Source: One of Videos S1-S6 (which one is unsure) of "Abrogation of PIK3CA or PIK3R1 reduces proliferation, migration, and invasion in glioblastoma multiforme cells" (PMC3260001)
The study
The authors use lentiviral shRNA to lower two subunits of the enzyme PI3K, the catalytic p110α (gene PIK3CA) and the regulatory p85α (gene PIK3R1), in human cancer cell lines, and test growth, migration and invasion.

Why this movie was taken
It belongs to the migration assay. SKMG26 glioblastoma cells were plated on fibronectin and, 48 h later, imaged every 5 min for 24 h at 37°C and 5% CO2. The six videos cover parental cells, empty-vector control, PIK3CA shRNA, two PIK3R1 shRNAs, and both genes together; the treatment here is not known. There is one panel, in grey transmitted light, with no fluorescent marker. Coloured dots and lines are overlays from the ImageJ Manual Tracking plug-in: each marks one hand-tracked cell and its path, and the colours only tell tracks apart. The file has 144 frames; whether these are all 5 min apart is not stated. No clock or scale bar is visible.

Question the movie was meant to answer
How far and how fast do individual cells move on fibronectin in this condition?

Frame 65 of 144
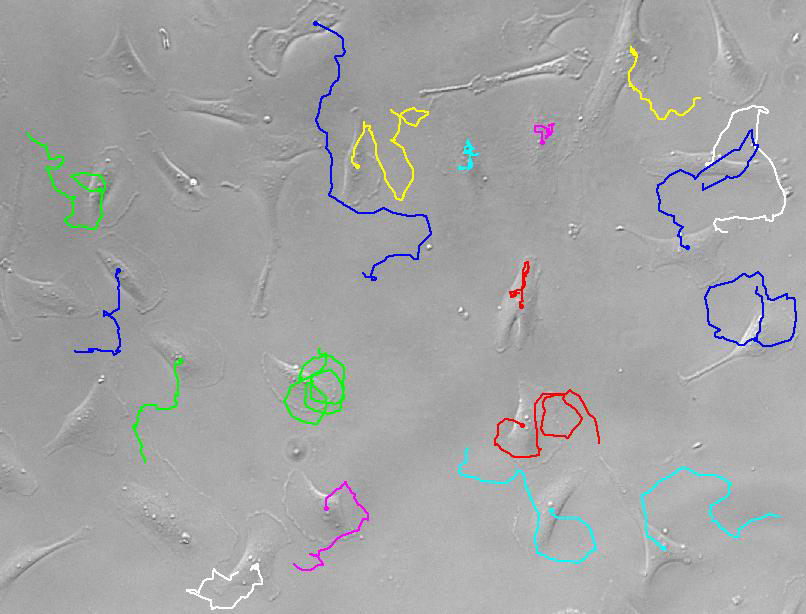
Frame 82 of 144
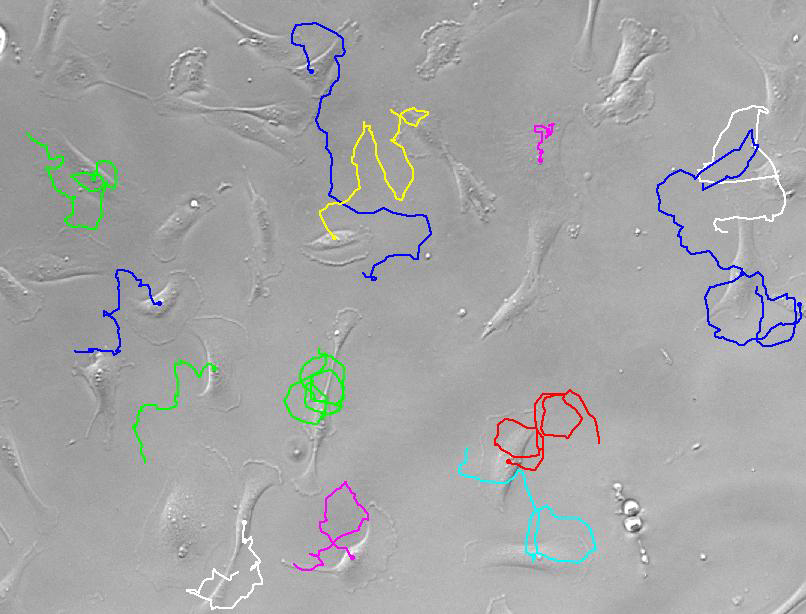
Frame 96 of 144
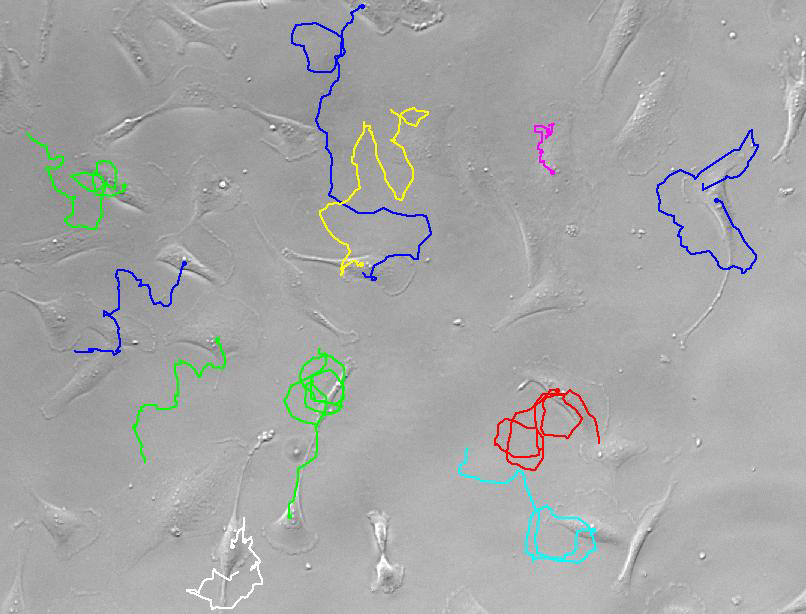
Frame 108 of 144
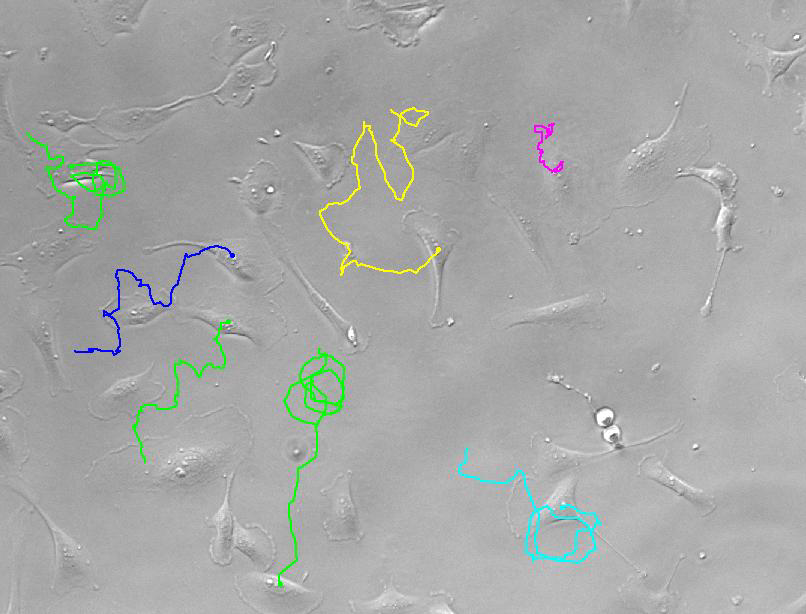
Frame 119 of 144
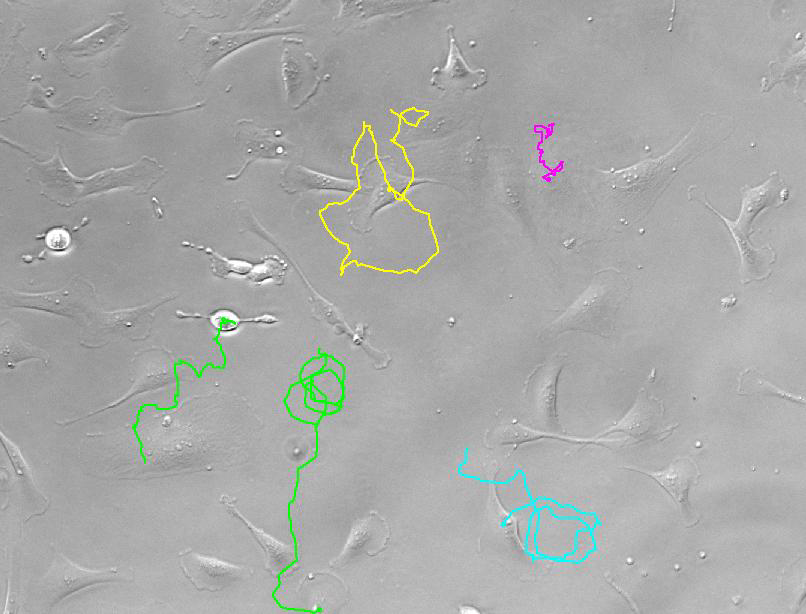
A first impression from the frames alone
An apparently severed rear piece ruffles, re-elongates, then slides along the old path and rejoins its parent. Seen: as the cell runs downward its upper end becomes a small ruffling piece at 90-94, elongates at 96, moves down the old track at 99 and is gone as a separate object by 103-107, when the body is a crescent. Inference: an unseen thread recoiled by actomyosin contraction is simplest. Otherwise a fragment followed its parent's trail. The sister case, where another cell's tail fragment never returned to its parent, suggests that the last remaining thread may decide between rescue and loss of cytoplasm.

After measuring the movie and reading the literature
Severed cell tail crawls back into its parent
In one glioblastoma cell, the rear end tore off, ruffled and moved back near the parent's old path, met the parent's trailing tail and disappeared into it, though whether the two truly fused is untested.

What cannot be tested here comes first: there is no nuclear or membrane label, so absence of a nucleus, membrane fusion and a very fine tether are all open. The complete sequence was seen once.

At about frame 78 a SKMG26 glioblastoma cell that had been circling stretches in two directions, with a spread front at each end. The body follows the lower front; the upper end becomes a club joined by one bright thread. Thread contrast in a clear window is 27.8 at frame 85 and 4.8, background, at frame 86. A second search over many line angles agrees, 12.5 and 11.0 falling to 3.0 and 3.1, and would have seen a thread about half as strong. It also gave one weak reading above background at frame 91, which counts against a complete break.

The piece does not spring back. Its cut end barely moves at 87-89, grows a small lamella, and the far end, which had touched another cell, lets go. It then ruffles and moves down near the old path. Its lower edge goes from y = 355 at frame 90 to 430 at 96, closing a gap of about 60 px to the parent's anchored tail. It is fastest, 23-29 px per frame, as it meets the tail. Self-propulsion best explains the approach; contraction along the tail probably explains the end. It becomes a bulge, then a bead, and is gone by 102-104.

So the first reader saw a real event. Its preferred cause, recoil of an unseen thread, is disfavoured; its alternative, a piece travelling back to its parent, fits better. Whether the trail guided it is unknown.

Other pieces argue against a general homing rule. Including this one I followed six. In the main movie, one free from frame 16 was picked up by a passing cell at 57-60; that cell's tail left another at 66-67, which a cell covered at 122-130. In s012 a shed piece was taken at 84-88 by a cell that came from the other side. In s014 one piece shed at 119-120 was met at 139-140 by a protrusion, probably the parent's, and stayed attached; a second has no known fate. Rejoining the parent is thus 1 complete and 1 probable of 6.

The source paper reports only mean speeds and distances. The nearest opened papers show movement without a nucleus and self-fusion of an intact cell. The new part is one torn-off piece going back into its own parent.

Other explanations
1. Recoil of an unseen thread, the first reader's preference (0.1). For: return near the old line, the weak line at frame 91, fastest travel at and after contact. Against: 0-2 px per frame just after the break, a protruding front, acceleration instead of decay. Contraction probably does explain frames 97-104.
2. Crawling guided or gently pulled by a fibre below detection (0.2). A thread under about half the contrast seen at frame 85 would be missed, so this stays open.
3. Chance meeting: the piece turned after touching another cell and the nearest thing on its way was the parent's tail. This concerns direction only, and is as good as trail-following; the 3 of 6 pieces picked up by other or unidentified cells favour it.
4. Engulfment, or the piece lying on or under the tail, instead of fusion: about as likely as fusion.
5. Separate small cell (under 0.02): continuity with the parent is visible at 78-85.
6. Overlay or compression artefact (under 0.01): the piece is clear of overlay at 86-91.
7. "The last thread decides rescue or loss" is not supported: this piece was recovered after its visible thread had gone.

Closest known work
Nearest opened: PMC12341899 (passages), amoebae artificially enucleated move with trajectory statistics like whole cells. Same: directed movement without a nucleus. Differs: made by the experimenter, and no return to a parent in the passages retrieved.
Also opened: PMC4401649 (passages), endothelial cells fuse with themselves in zebrafish vessel pruning; it cites Sumida and Yamada 2013 (PMC3839738, not in the open collection) on self-contact elimination by membrane fusion in MDCK cells. Same: a cell joining itself. Differs: the parts were never severed.
Abstracts only: PMC4552846 (cut Dictyostelium fragments bleb), PMC7666582 (platelets migrate by lamellipodia), PMC13419584 (motile neutrophil cytoplasts).
From memory, untested: motile microplasts in glioma (Yount and colleagues, about 2007) and in fibroblasts (Albrecht-Buehler, about 1980).
Left as new: one spontaneous piece that was shed, crawled and went back into its own parent. Ten title-and-abstract searches found no such report, which is weak evidence of absence.

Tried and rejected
- First high-gain view saturated; redone with local contrast.
- Automatic search for small moving objects: too many false hits; a stricter one missed the main event, its positive control. Negatives discarded; used only to find candidates checked by eye.
- Segmentation at 86-89 merges the piece with a neighbour and is not used.
- Line search: top band rejected because empty frames score up to 19.1; the frame-91 reading of 5.5 is unexplained and kept as evidence against.
- Homing as a general behaviour: rejected, since 3 of 6 pieces were picked up by other or unidentified cells.
- Pure recoil for frames 86-96: disfavoured, not excluded.
- Beads in the parent after merging: similar granules were there before, so no proof of engulfment.
- Physical speeds not given: pixel size and frame interval are uncertain.

